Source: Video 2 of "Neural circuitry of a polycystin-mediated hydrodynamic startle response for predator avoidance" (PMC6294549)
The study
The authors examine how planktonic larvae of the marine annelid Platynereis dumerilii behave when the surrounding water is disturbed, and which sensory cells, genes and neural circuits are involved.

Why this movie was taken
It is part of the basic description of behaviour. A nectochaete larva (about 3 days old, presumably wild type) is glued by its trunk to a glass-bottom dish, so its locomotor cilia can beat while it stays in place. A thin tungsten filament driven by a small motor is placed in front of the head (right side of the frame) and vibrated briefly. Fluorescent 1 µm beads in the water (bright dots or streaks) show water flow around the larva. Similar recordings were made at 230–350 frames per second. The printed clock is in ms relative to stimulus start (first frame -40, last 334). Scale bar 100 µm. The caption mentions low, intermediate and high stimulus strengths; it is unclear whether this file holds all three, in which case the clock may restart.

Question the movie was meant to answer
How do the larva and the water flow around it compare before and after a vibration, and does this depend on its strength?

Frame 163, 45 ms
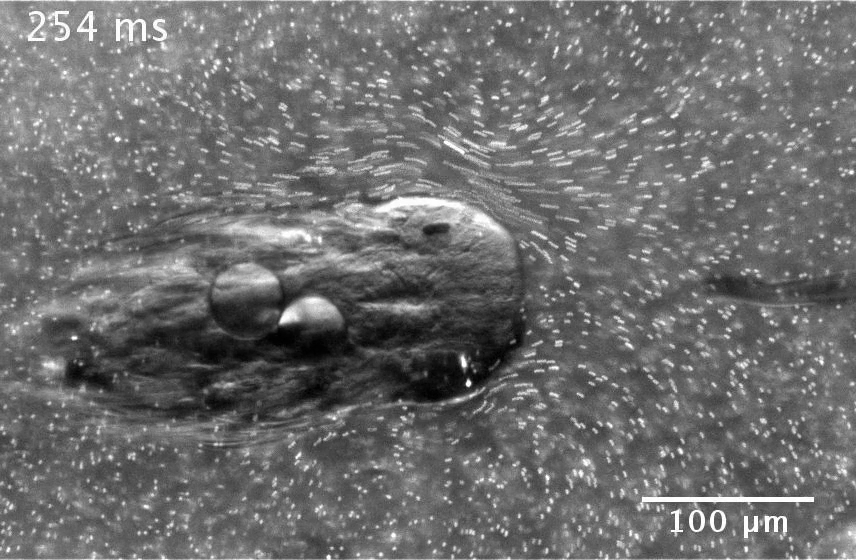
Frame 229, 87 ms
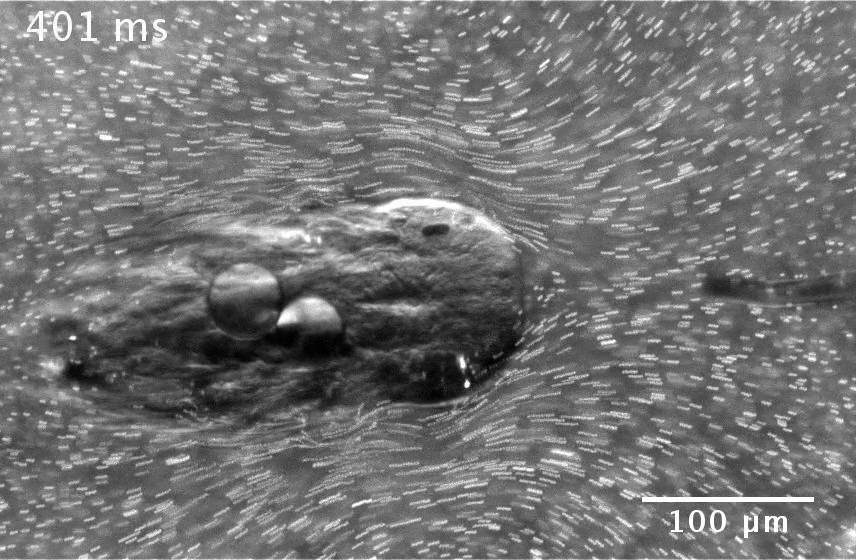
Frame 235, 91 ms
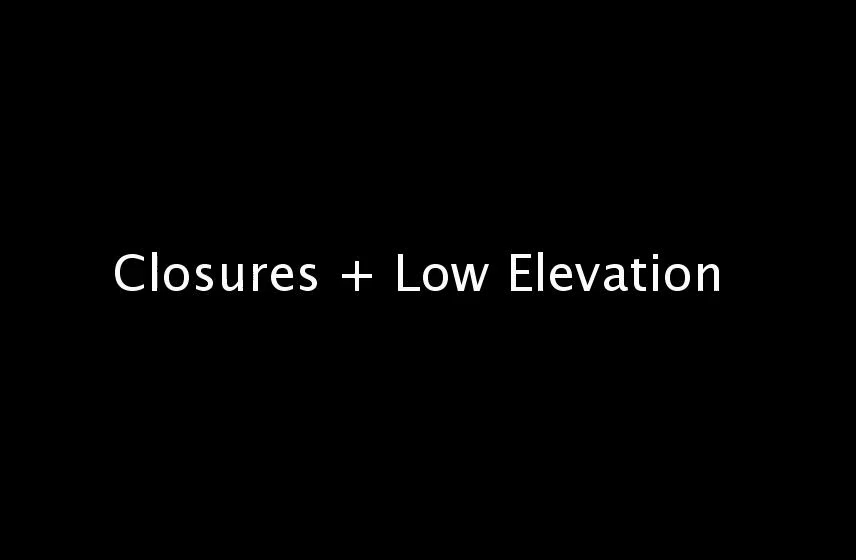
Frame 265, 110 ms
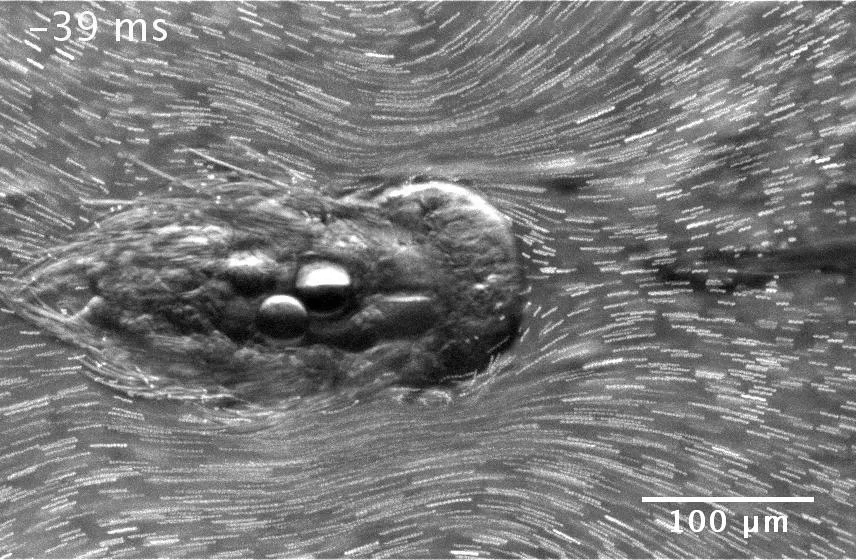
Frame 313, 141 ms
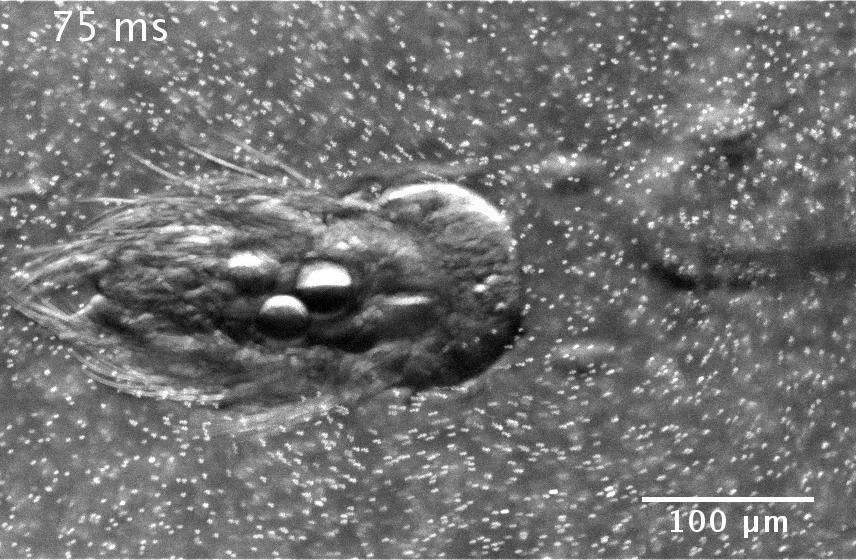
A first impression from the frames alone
The same side restarts first in both trials of one larva, suggesting a stable left–right bias in release from ciliary arrest. Seen: in trial 1, tracks return beside the head on the dark-eye-spot flank by about 187–214 ms (printed clock), while the flank with the paired glints stays nearly still until about 267–321 ms. In trial 3, after a much stronger stimulus and a full startle, the first tracks (254–294 ms) are again beside the head on the dark-eye-spot flank, and the other side is weaker. The larva in trial 2 restarts almost symmetrically. Known: ciliomotor neurons coordinate arrests across the whole body in these larvae. Inference: the stop looks shared, but release may be set separately on each side, with a bias that persists in an individual. In a free larva this would produce a turn on restart. Tilt, focal plane or glue on one side could give the same repeatable bias.

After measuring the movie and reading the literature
One flank restarts swimming first, seen once clearly
In one of three recordings, after a weak vibration stopped a worm larva's swimming cilia, water began moving again on one side roughly 40-80 milliseconds before the other, and a second recording of the same larva did not reliably show the same side leading.

The decisive tests (many weak stimuli per larva, remounted flipped, with cilia or calcium imaged on each side) cannot be run on these files. The one repeat available does not support a stable bias. What remains is one clear event in 1 of 3 trials.

Swimming Platynereis larvae stop their locomotor cilia when the water is shaken. The claim is that the restart is sided, and that one larva favours the same side twice.

In the weak-stimulus trial, water moves rearward beside the dark-spot flank from about 167-180 ms. The other flank keeps drifting forward until about 247 ms after background correction. Streak lengths, which need no such correction, agree: 17.7 against 8.8 px at 253 ms, equal again by about 350-390 ms. Edge activity and flow maps give the same order. Several measurements qualify this. Uncorrected velocity shows the late flank slowing its drift from 207 ms, a lag of only about 40 ms, which is comparable with the blur from overlaid frames. The early flank also stopped about one picture later, and its trunk and far-field flow was stronger just before the stop. A weaker arrest or a sided mounting would explain those.

The same larva appears in trial 3. By eye and by edge activity the same flank leads. After background subtraction it leads at 200-227 ms, the other leads at 254-280 ms, and then they are equal; net displacement is larger on the other flank. Raw velocities and maps show similar medians on both sides. The clip ends before recovery. The other larva, in trial 2, restarts on both sides within one picture. None of three other movies can test it.

The source paper measures when cilia stop, and left-right delay for parapodia only, in Figure 1 and its supplement. Figure 8 and the text argue for bilateral coordination. Restart per flank was not found in what I read; Figure 4 and the source-data tables were not opened. The nearest work, PMC5531833, reports trunk cilia resuming 19±3 ms after the prototroch, and release as calcium falls. A flank-to-flank lag is what is left as new.

Seen: water restarting on one side first, once. Untested: that cilia on the late side were still arrested, the cause, anatomical side, any turn in a free larva, and repeatability. The stable-bias claim should be dropped until repeated.

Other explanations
1) Unequal stimulus or unequal arrest strength on the two sides, about 30%. For: one needle, one mounting, top stops later and restarts sooner. Against: needle near the head midline; the paper argues both sides' receptors are stimulated in most cases.
2) Sided mounting, roll or glue drag, about 20%. For: a dark spot is visible on one side only; trunk and far-field baseline flow stronger on the top in trials 1 and 3; anatomical left and right unknown. Against: head-flank flow equal before and by about 350 ms.
3) Backflow or bulk flow masking the bottom restart, about 10% in trial 1 and the main problem in trial 3. For: about +0.35 px/step (about 0.015 mm/s) forward drift; raw lag shortens to about 40 ms. Against: streak lengths, which do not use background subtraction, still give about 80 ms.
4) Overlay or clock artefact, under 5%: blurs both sides equally.
5) Stable left-right bias of the individual, about 15%, overlapping with the intrinsic and mounting readings: 0 of 1 reliable repeats.

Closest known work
Nearest, opened: PMC5531833 (keywords and a 12,000-character passage). It reports spontaneous arrests synchronous across bands, prototroch resuming first and paratrochs 19±3 ms later, and release as calcium falls. Same: restart can be staggered though the stop is shared. Left as new: a lag between flanks, seen in one vibration-evoked arrest; no such lag was found in the passages read.
PMC6294549 (source, opened): same movie; restart per flank not treated in what was read.
PMC7017327 (review, opened by keyword): coordinated arrests, and unilateral ciliary reversal in ctenophores, a different mechanism and animal.
PMC4059887 (abstract only): light imbalance steers by muscle bending.
PMC11412693 (abstract only): pressure alters head-band beating.

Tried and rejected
Raw PIV failed on fast flow (near zero on streaks), so baseline and trial 2 rest on streaks. Trial 3 streak lengths are inflated by oscillation, so background-subtracted displacement was used, and it did not support a consistent order. The different-animal refutation for trials 1 and 3 was tested and rejected. Trial 2 is a different-looking larva, so not a within-animal control. My first draft called baseline flow symmetric and the stop shared; that is narrowed here to the head flank, and to about one picture. It also gave only the longer lag; the shorter raw lag is now stated.

